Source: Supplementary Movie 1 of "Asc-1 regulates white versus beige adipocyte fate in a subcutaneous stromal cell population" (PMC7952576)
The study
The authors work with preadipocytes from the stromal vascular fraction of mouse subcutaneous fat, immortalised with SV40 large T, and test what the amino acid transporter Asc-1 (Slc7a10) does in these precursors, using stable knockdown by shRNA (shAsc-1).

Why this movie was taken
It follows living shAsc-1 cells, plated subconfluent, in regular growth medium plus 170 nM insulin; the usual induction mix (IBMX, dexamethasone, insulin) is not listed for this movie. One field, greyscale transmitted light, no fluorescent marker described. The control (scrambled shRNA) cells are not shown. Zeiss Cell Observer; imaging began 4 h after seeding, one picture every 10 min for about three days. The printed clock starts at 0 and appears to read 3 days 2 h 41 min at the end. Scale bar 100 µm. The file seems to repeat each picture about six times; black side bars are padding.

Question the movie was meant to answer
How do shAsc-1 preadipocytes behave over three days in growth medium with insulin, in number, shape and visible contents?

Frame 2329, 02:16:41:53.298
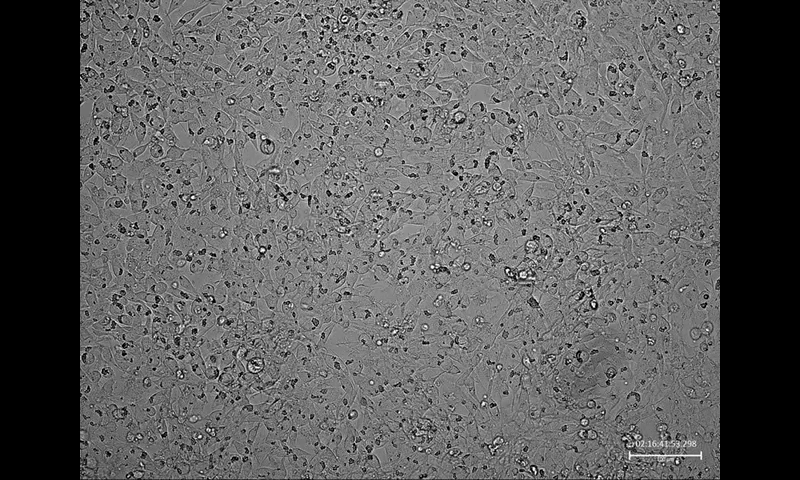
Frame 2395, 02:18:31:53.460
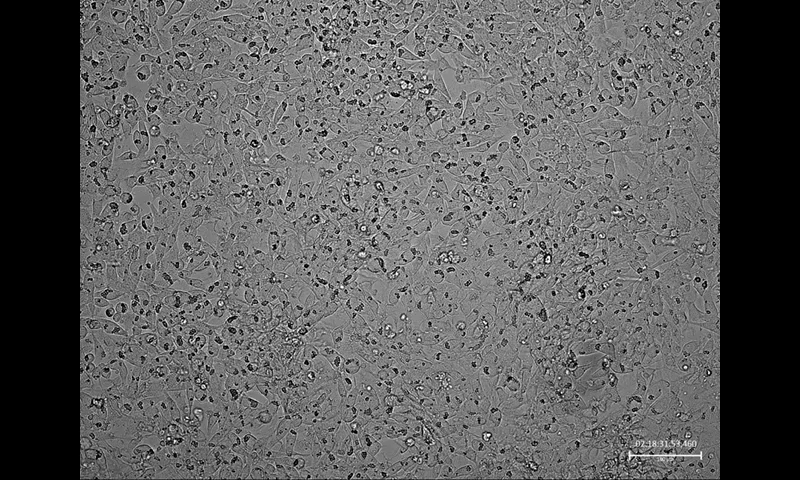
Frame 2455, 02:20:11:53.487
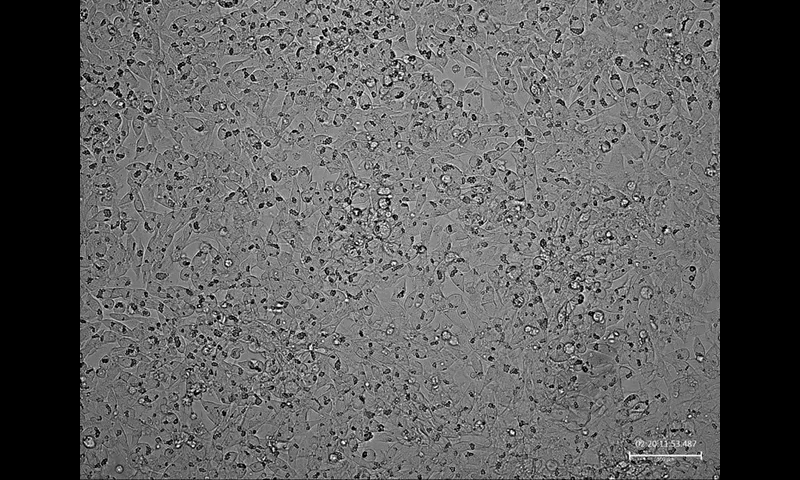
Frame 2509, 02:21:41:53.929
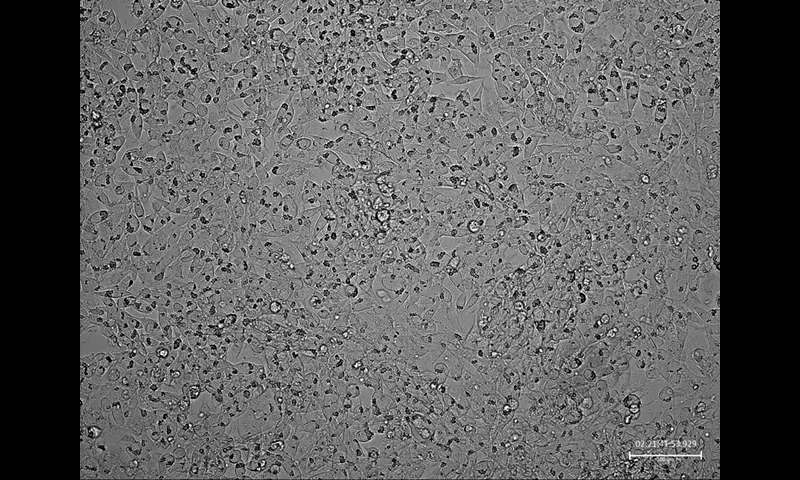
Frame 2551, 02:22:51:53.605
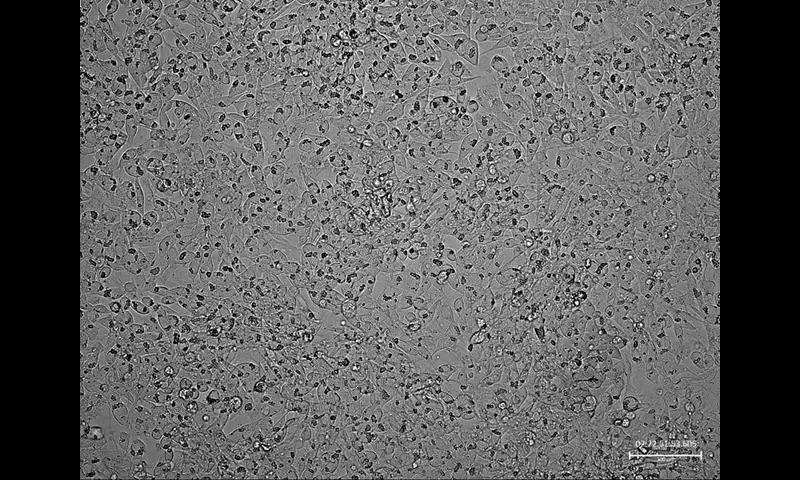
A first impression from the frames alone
A granule-carrying cell divides and gives nearly all its granules to one daughter. Seen: an elongated cell with a row of granules rounds up, holds them in a crescent and splits at about 2 d 19:41. One daughter keeps most of the granules and settles in the sheet; the almost clear one stretches into a spindle in the gap. Inference: if the granules are droplets or lysosomes, one division could make metabolically unequal sisters, one resembling a storage cell and the other a motile precursor. The one-sided crescent before the split may set the bias. It could also be chance partition of a single clump.

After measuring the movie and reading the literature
A dividing fat precursor shares granules unevenly
One dividing fat-precursor cell passed about four fifths of its dark granules to one daughter; in 15 measured divisions the split ran from nearly even to lopsided with no sign that the cell aims its division, although daughters were sometimes more unequal than chance cutting predicts.

What cannot be settled comes first. There is no control movie, no lipid stain and no depth, and no sister pair could be followed to a fate. One test also went against the simplest explanation, as described below.

The authors report that fat-cell precursors depleted of Asc-1 go on dividing while laden with lipid, and call it surprising. They do not say how a dividing cell shares its granules.

The reported division is real (1 event). A cell beside a gap carries granules along one edge, rounds up with them in a crescent, and splits; two round daughters stand side by side at frame 2441. The upper one flattens into the sheet with the row of granules. The lower one spreads in the gap with one visible granule. Darkness after spreading is 1427 against 292, about 83:17, and the sum is close to the mother's clump.

To see whether this is unusual, I searched for rounded cells becoming pairs; the reported cell emerged among the top candidates. I chose 15 divisions of granule-bearing cells by eye. At the middle threshold the larger share runs from 0.53 to 0.85, with 6 of 15 at 0.70 or above; the reported cell is fourth.

Clump position matters. Cutting each mother's granule image along the actual division axis points to the richer daughter in 11 or 12 of 15, with rho 0.60 and 0.71 at the two lower thresholds. The axis shows no sign of being aimed: its angle to the clump looks random, and actual axes give no more unequal predicted shares than random cuts at any threshold (p 0.53-0.82). Tight aiming would have been caught; loose aiming (45 degree spread) would not.

Against this, at the two stricter thresholds the daughters are more unequal than random cutting predicts (0.720 against 0.669, p=0.006; 0.754 against 0.686, p<0.001), and prediction from the mother weakens. Noise and unequal focus inflate such shares, but I could not separate them from real sorting. Passive cutting therefore stays the best explanation at about 65%, not a proven one.

A storage sister and a motile sister are not supported: over nearly the same period the clear daughter moved about 10 um and its sister's granules about 13 um, and the clear one was born beside open space (inference from the frames).

The nearest opened paper, PMC5407891, filmed droplet-bearing 3T3-L1 cells dividing. What remains new is the sharing in 15 divisions of this one culture: a modest result, most useful as a possible source of cell-to-cell variation.

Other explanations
1. Active or late biased sorting that makes daughters more unequal than geometry (about 20%). For: the excess at thresholds 60 and 75 (p=0.006, <0.001) and the frame-1826 division. Against: no significant excess at 30 and 45; noise and focus push the same way. A stained, 3-D measurement is needed and cannot be run here.
2. Division axis aimed at the clump (about 10%). Against: checks above; weak alignment remains possible.
3. Tracking, focus or selection artefact driving the population pattern (about 5%; for the reported event itself under 3%). The 15 were picked by eye from the 72 best detector candidates, so they favour clear, uncrowded cells.
Separate question, sisters with different fates or motility: not supported, 0 pairs followed to fate. Manual net movement was about 10 um for the clear daughter (2446-2476) and 13 um for its sister's granule bar (2446-2471); the clear one was born at an existing gap and is lost after about frame 2541.
Separate question, granules are lysosomes or debris and not lipid: about 15%; no stain.

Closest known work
Nearest opened: PMC5407891: time-lapse of induced 3T3-L1 cells with lipid droplets dividing in two. Same kind of event; passages read give no share per daughter. Left as new here: shares for 15 divisions and their relation to clump position, in a different, uninduced line.
PMC8836802 (opened): unequal lysosome inheritance in human neural stem cells, tied to Notch activity; similar sister-ratio measure, different organelle, with a fate link absent here.
PMC7952576 (source, opened): same movie, reports division of lipid-laden cells, not the partition.
Abstract openings only: PMC12033372, PMC12706016, PMC12322191 (peroxisomes, mitochondria) and PMC4347614 (passive and active partition in yeast).
Ten searches of open titles and abstracts found no droplet shares between sister fat precursors.

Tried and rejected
Telophase darkness as a precise share: rejected, since it shifts with threshold (reported cell 0.66 to 0.94) and a near granule-free division (frame 1886) gave 0.55 to 0.85. The claim that shares simply match random partition was narrowed after a check. Detector candidates with persistent single rings, dying cells or unclear second daughters (including frames 2336, 1601, 1921) were left out. Following the clear daughter stopped at about frame 2541. Not possible here: control cells, lipid stain, 3-D measurement, sister fate.

